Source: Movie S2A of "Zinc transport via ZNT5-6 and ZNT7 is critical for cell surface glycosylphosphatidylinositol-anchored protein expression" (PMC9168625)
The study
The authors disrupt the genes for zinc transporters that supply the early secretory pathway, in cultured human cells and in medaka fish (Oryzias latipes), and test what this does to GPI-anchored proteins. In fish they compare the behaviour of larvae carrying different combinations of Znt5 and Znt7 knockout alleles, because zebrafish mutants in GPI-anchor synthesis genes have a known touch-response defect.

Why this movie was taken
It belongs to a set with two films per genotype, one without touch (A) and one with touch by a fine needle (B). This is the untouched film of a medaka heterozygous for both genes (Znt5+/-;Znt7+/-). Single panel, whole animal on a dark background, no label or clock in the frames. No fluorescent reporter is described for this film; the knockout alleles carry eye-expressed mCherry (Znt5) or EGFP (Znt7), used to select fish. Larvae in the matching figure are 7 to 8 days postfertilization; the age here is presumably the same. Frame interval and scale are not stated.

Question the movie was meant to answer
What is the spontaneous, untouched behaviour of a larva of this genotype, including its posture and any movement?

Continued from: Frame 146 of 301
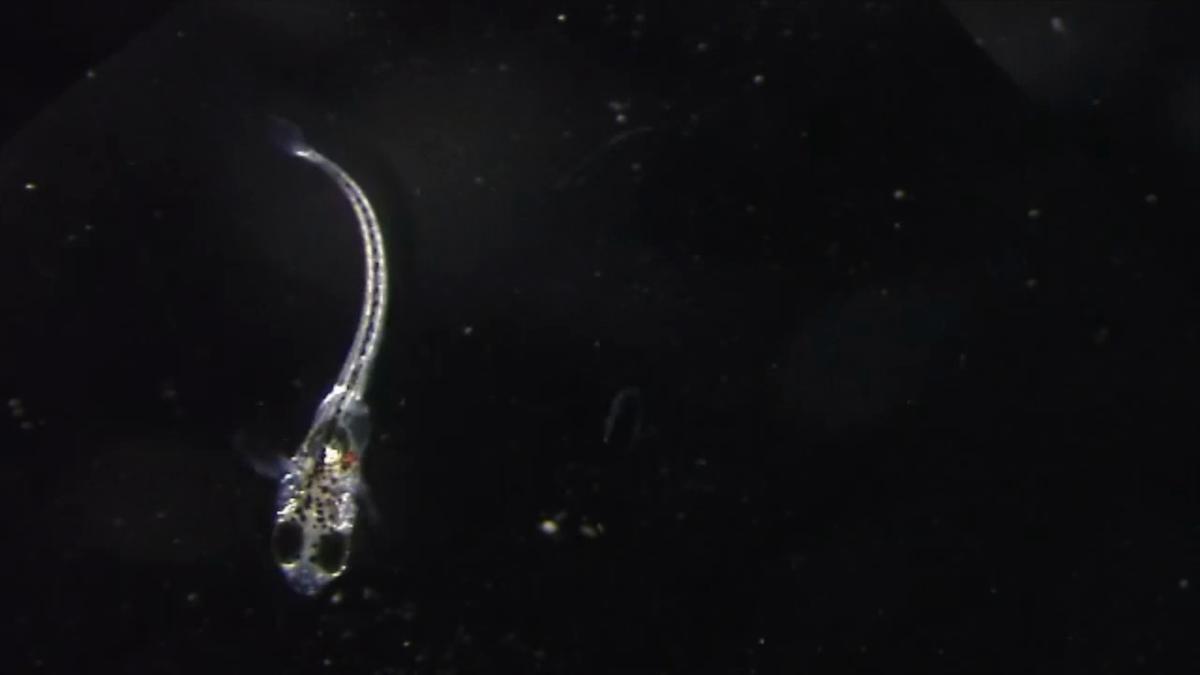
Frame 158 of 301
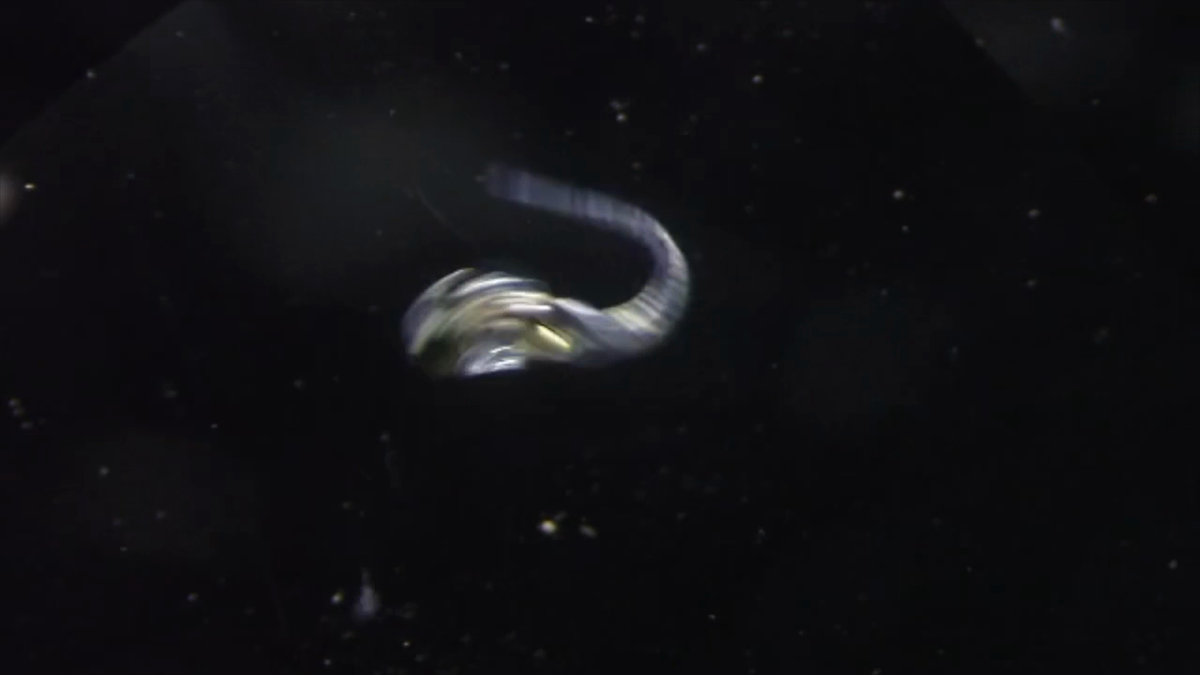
The larva has escalated from broad turns to fast, deep body bends, with no needle visible. It first reappears facing about 130-140 degrees to its left, with the gut region carried back about a fifth of a body length, opposite to its old heading, and the fins no longer visibly spread. In zebrafish larvae, fins kept in against the body accompany faster swimming [PMC3281131]. An S-shape follows, bent right behind the head and left in the tail. The head then nearly reverses direction as the tail curls far around the right side, as if the right-sided bend has deepened and travelled tailward.

Right spinal motor neurons are probably recruiting more trunk muscle than in the earlier right turns. With the earlier deep left fold, this argues that strong contractions are available on both sides. However, the dorsal melanophore row is hidden and the belly's reflective tissue shows beside the body, so the larva has probably rolled and these side labels are provisional. Swimming this vigorous could still be spontaneous or follow an unseen stimulus.

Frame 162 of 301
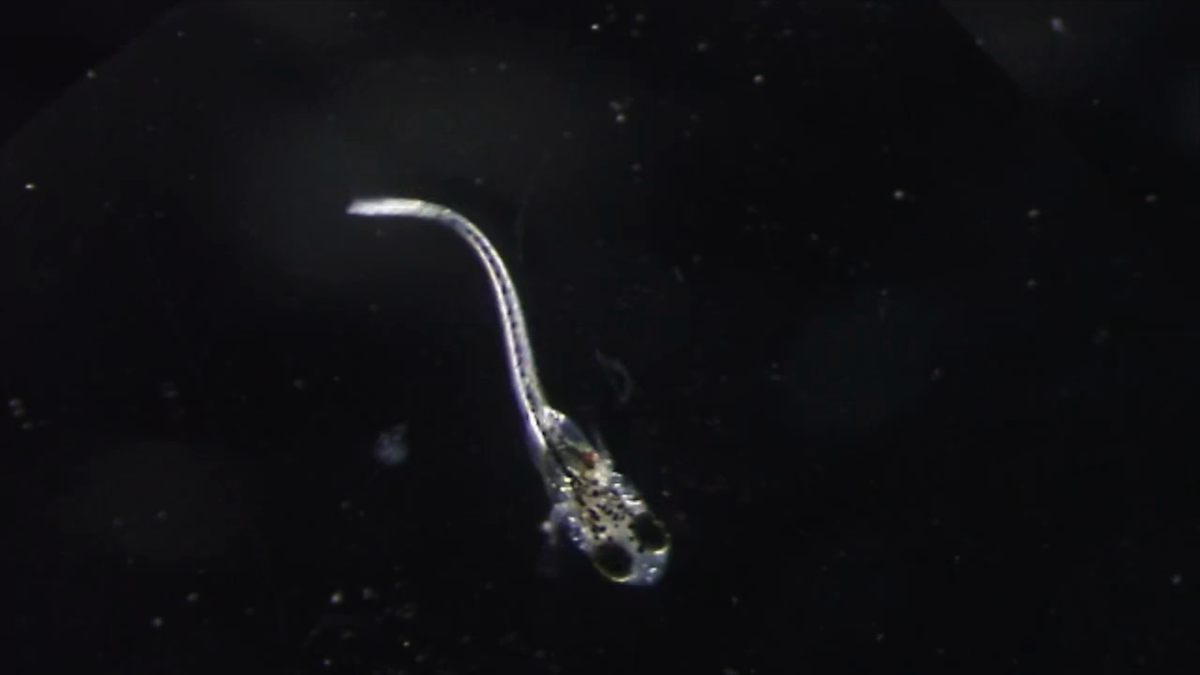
The larva has turned its deep right-sided curl into a leftward swimming stroke that carries it forward. Its head now points roughly 110-120 degrees to the left, taking the shorter of two possible swings because the rotation was not captured. The gut region has moved about a quarter of a body length along the new heading. The trunk bends gently left behind the head while the tail still curves right, so the earlier right-sided contraction has probably travelled tailward as left spinal motor neurons took over in front. A loose flake has apparently shifted in the opposite direction, as water pushed back by the tail would be.

Both eyes and the dorsal melanophore row are visible again, so the larva is back-up after its probable roll, which suggests working balance reflexes. The left pectoral fin appears folded on the inside of the turn, but a background particle obscures the right one. No needle is visible, so the trigger remains unknown.

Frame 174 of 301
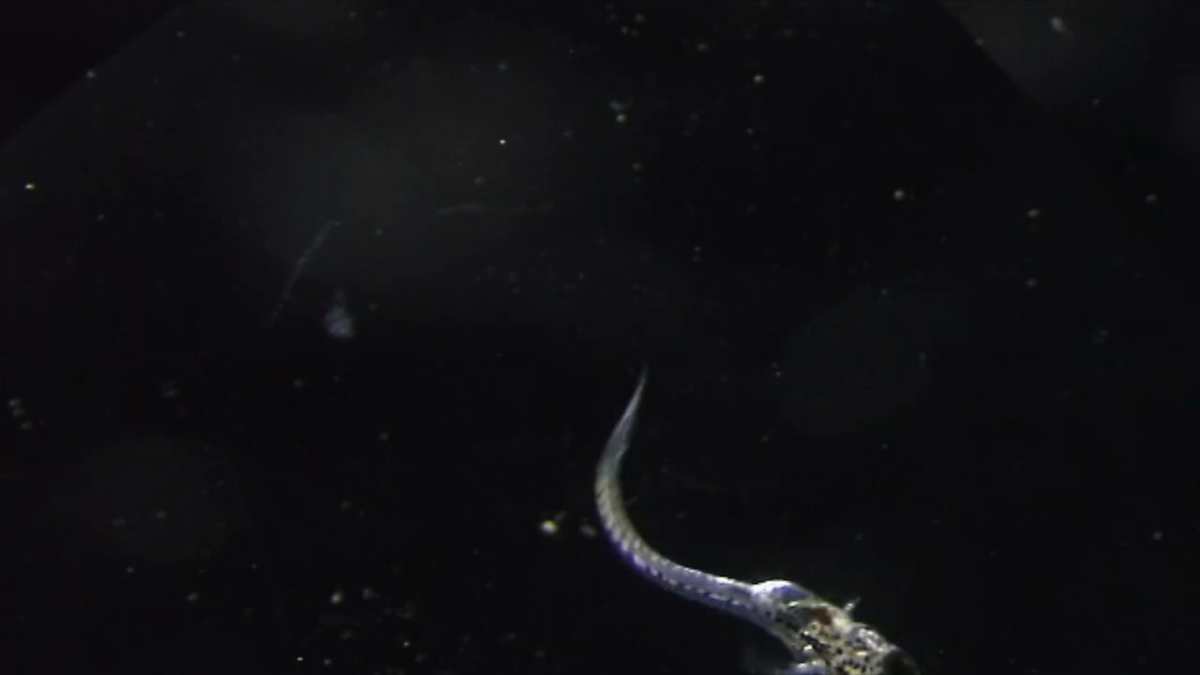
The larva is now swimming forward, and successive images follow one bend down its body more clearly than before. The left-sided curve behind the head deepens and moves along the trunk, the right-sided curl is pushed toward the tail tip and shrinks, and the tail finally bends fully to the left. Spinal circuits are therefore probably firing left motor neurons in head-to-tail order while the right side falls quiet.

The gut region advances about half a body length, yet the head veers only some 20-25 degrees left, so this stroke spends more on thrust than the preceding turns did. The loose flake drifts tailward, probably carried by the wake.

The stationary particle falls behind, showing the right pectoral fin spread outside the turn while the left stays folded. The left fin opens only in the last image, as the tail swings to the left, and the right is still partly out. Fin and trunk commands therefore shift together here, but not as a strict one-in, one-out pairing.

The dorsal melanophore row remains visible, so balance is holding. No needle is visible; the snout is leaving the field, limiting later posture readings.

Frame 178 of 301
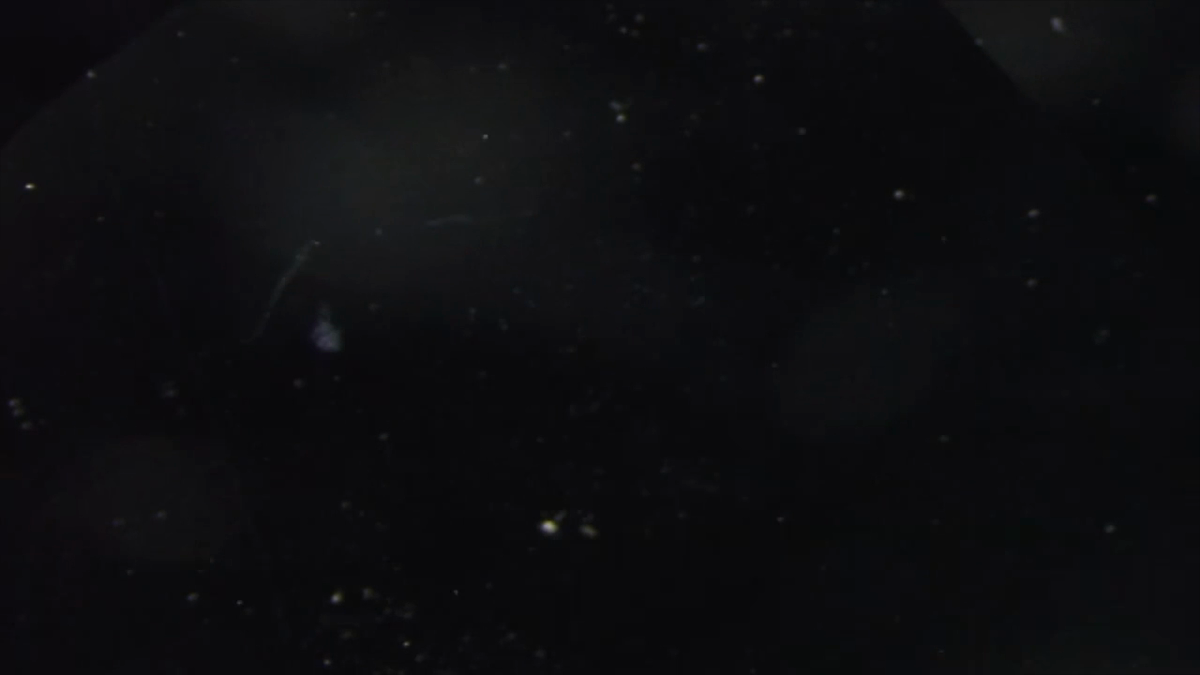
The larva has swum out of the field, still with no needle seen, so the bout begun earlier carried it away from its starting place. Its posture does not change at first, probably because the image repeats. Its body is then wholly absent, while the settled particles stay in place, showing that the fish moved rather than the camera.

To clear the edge, its tail tip had to shift by at least about half a body length within a few frames, probably faster than the previous stroke. Trunk muscle probably delivered another strong stroke, with right motor neurons taking over from the left tail bend, but no image captures it. Tail curling could also have helped clear the edge.

The loose flake and nearby fibres drift a little after the fish has gone, consistent with water set moving by its tail. This double heterozygote can sustain vigorous swimming through to departure; its present posture, the bout's trigger and its touch sensing remain unknown.

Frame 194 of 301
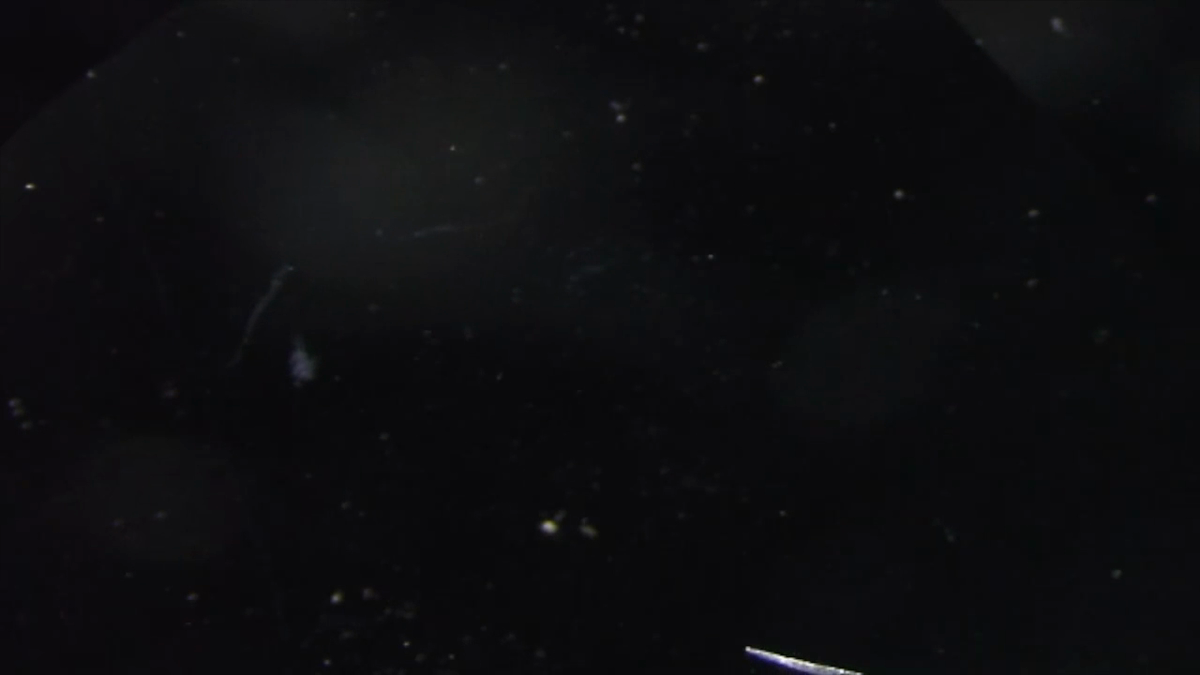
The larva is only partly out of view: a thin, pointed tip that slides in at the edge it left by is almost certainly its own tail. The tip has the tail's bright upper rim, dimmer underside and tapering end, and it bends when it first appears by frame 182 before straightening by 186. The needle in the companion touch films is instead a broad shaft with separate glints.

By the end about a fifth of the body length shows. The tail then eases a little further into view, tip first, at nearly constant angle, so the trunk muscle is probably almost quiet and the fish is pausing or drifting slowly backward, as it did in an earlier fin-spread coast. The head and fins are hidden, so fin braking cannot be checked. The tail lies turned somewhat left of the heading at departure, so some leftward turning probably continued outside.

The water is still settling: the loose flake drifts the same way but slows with each image, while settled particles stay put. Fading flow from the tail strokes explains this best. No touch is visible.

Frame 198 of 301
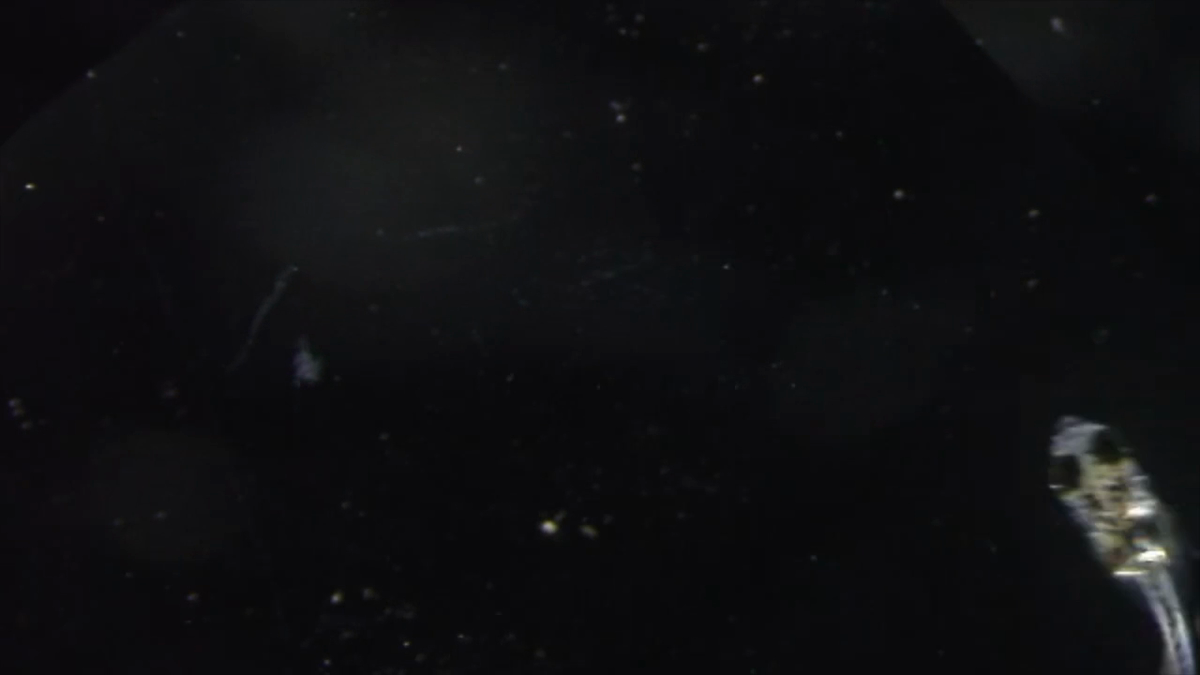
The larva is back in view at the edge, head leading into the field and hind body still outside, so its pause beyond the edge has ended in a new fast turn. If the tail seen last lay in line with the body, the head has swung about 130 degrees, taking the shorter, leftward way, within one sampled step. That is as large and quick as its earlier turns, so a strong one-sided trunk contraction probably drove it, although the bend itself was not captured.

The visible trunk curves only gently to the left, so there is no deep fold now. Whether it is swimming or coasting is unclear, though the streaked head suggests movement.

Both eyes and the melanophores of the head lie uppermost, so balance is largely holding. Reflective tissue shows more on the right flank, which suggests a slight roll. The pectoral fins cannot be read reliably.

The tail tip has gone from the place where it lay, as expected if the fish turned in place. No needle or contact is visible, so the return is probably self-driven; touch sensing remains untested.

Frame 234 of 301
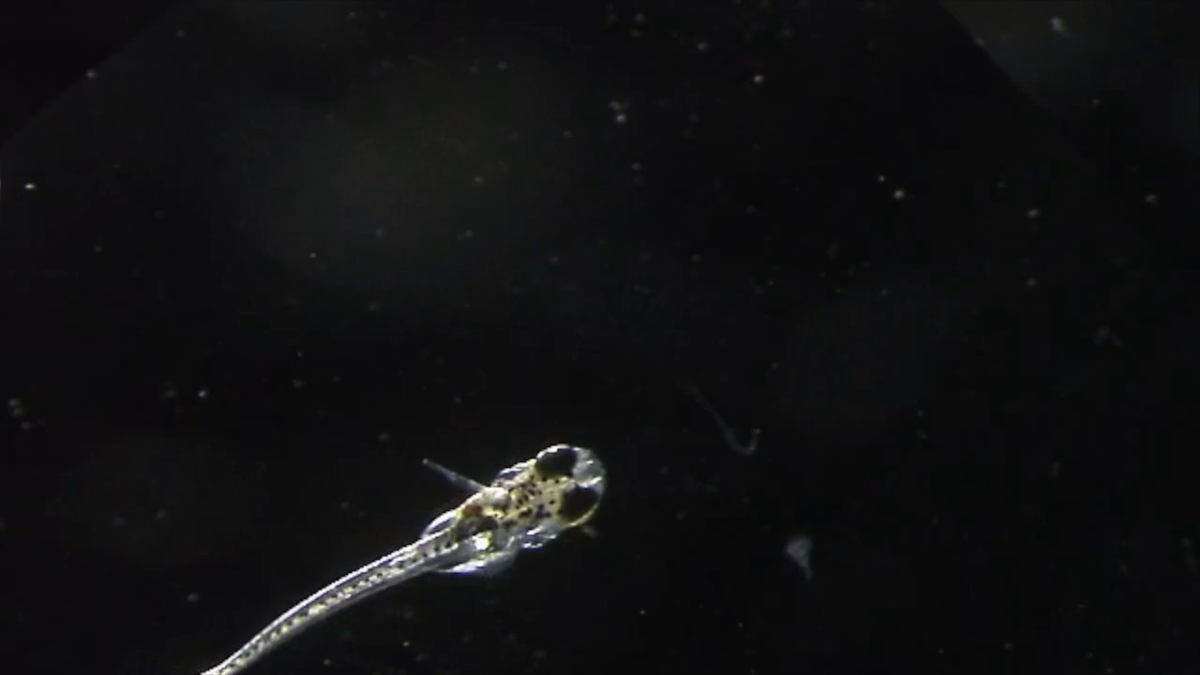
The larva is swimming under its own power in vigorous bursts separated by slow, fin-spread phases. It enters nearly straight with its right pectoral fin out, then bends its tail strongly to the right and shoots about a body length across the field. By the next image it has turned about 90 degrees left and covered another body length, fins close to the body. Right and then left trunk muscle probably contracted in turn. It slows with both fins spread, veering slightly left, which again fits braking while trunk output falls.

A second burst then begins with a strong left-sided bend that swings the head about 70 degrees left. Its tail next curls into an almost closed loop, provisionally around its right side, with the head outside the field. The larva emerges facing nearly the opposite way, so the direction of that last turn is unknown. It ends gently curved, left fin spread and melanophore-lined back uppermost, so balance survived the reversal.

No needle is visible, and repeated propulsion far from any edge argues that the fish, not a push or stirred water, powers this activity. Touch sensing remains untested.

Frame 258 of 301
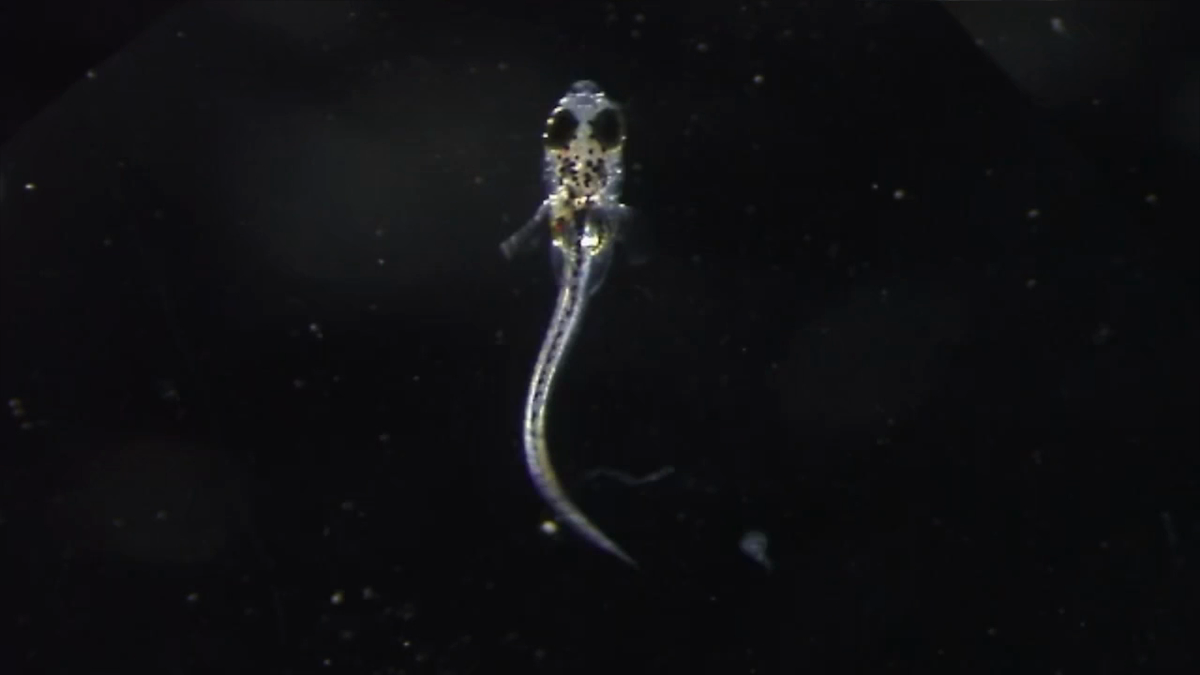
The larva shifts from slow fin-driven movement to trunk-powered swimming. Its trunk straightens while the pectoral fins change places, left out first, then right, then both partly spread, and the snout creeps forward by less than a tenth of a body length. Fin motor neurons are probably beating the two fins alternately, so my braking explanation for these slow phases is incomplete: the fins seem to steady or gently propel the fish as well.

The trunk then bends left behind the head as the tail curls strongly right. This S-shape probably reflects left motor neurons taking over in front while right-sided contraction persists rearward. The head turns about 65 degrees left overall, mostly late, and the gut region advances about half a body length in the final step, shifting a fibre near the tail.

The left fin is out on the inside of this turn, weakening my simple fin-trunk pairing. Both eyes and the dorsal melanophores stay uppermost, so balance holds. No needle is visible.

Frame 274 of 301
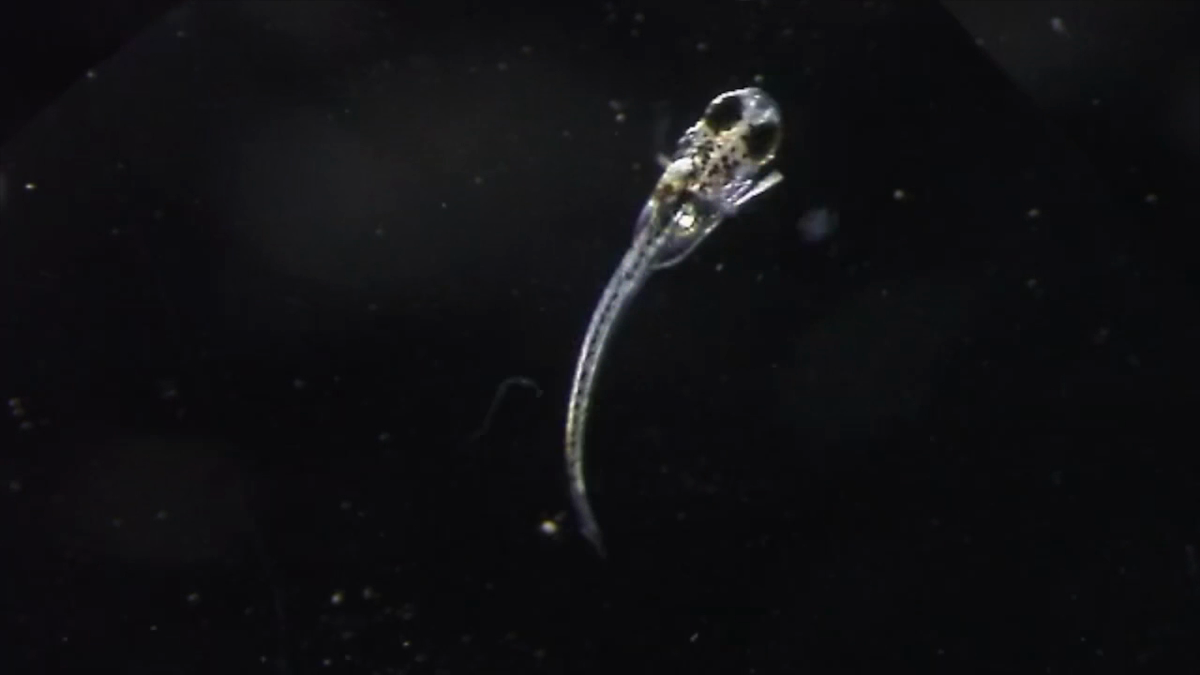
The larva has swum partly beyond the field edge, reversed itself with a deep right-sided bend, and swung back to the left. First the left bend behind its head passes into the tail as the trunk straightens, again consistent with left motor neurons firing in head-to-tail order. The gut region then advances about half a body length, forward and to the left, while the blurred tail curls right, so right motor neurons have probably taken over.

The larva next reappears folded into a C, with its head about 130 degrees right of its earlier heading, before ending up some 90 degrees back to the left (taking the shorter swing). It finishes gently curved to the right, with its right fin spread. Despite vigorous trunk output, its net displacement is small.

The smeared head and hidden dorsal melanophores suggest a roll in the fold; the melanophores are visible again at the end, so the fish has probably righted itself. It turns back at the edge with no needle or other visible object near it, so these reversals are probably self-generated, though unseen cues remain possible.

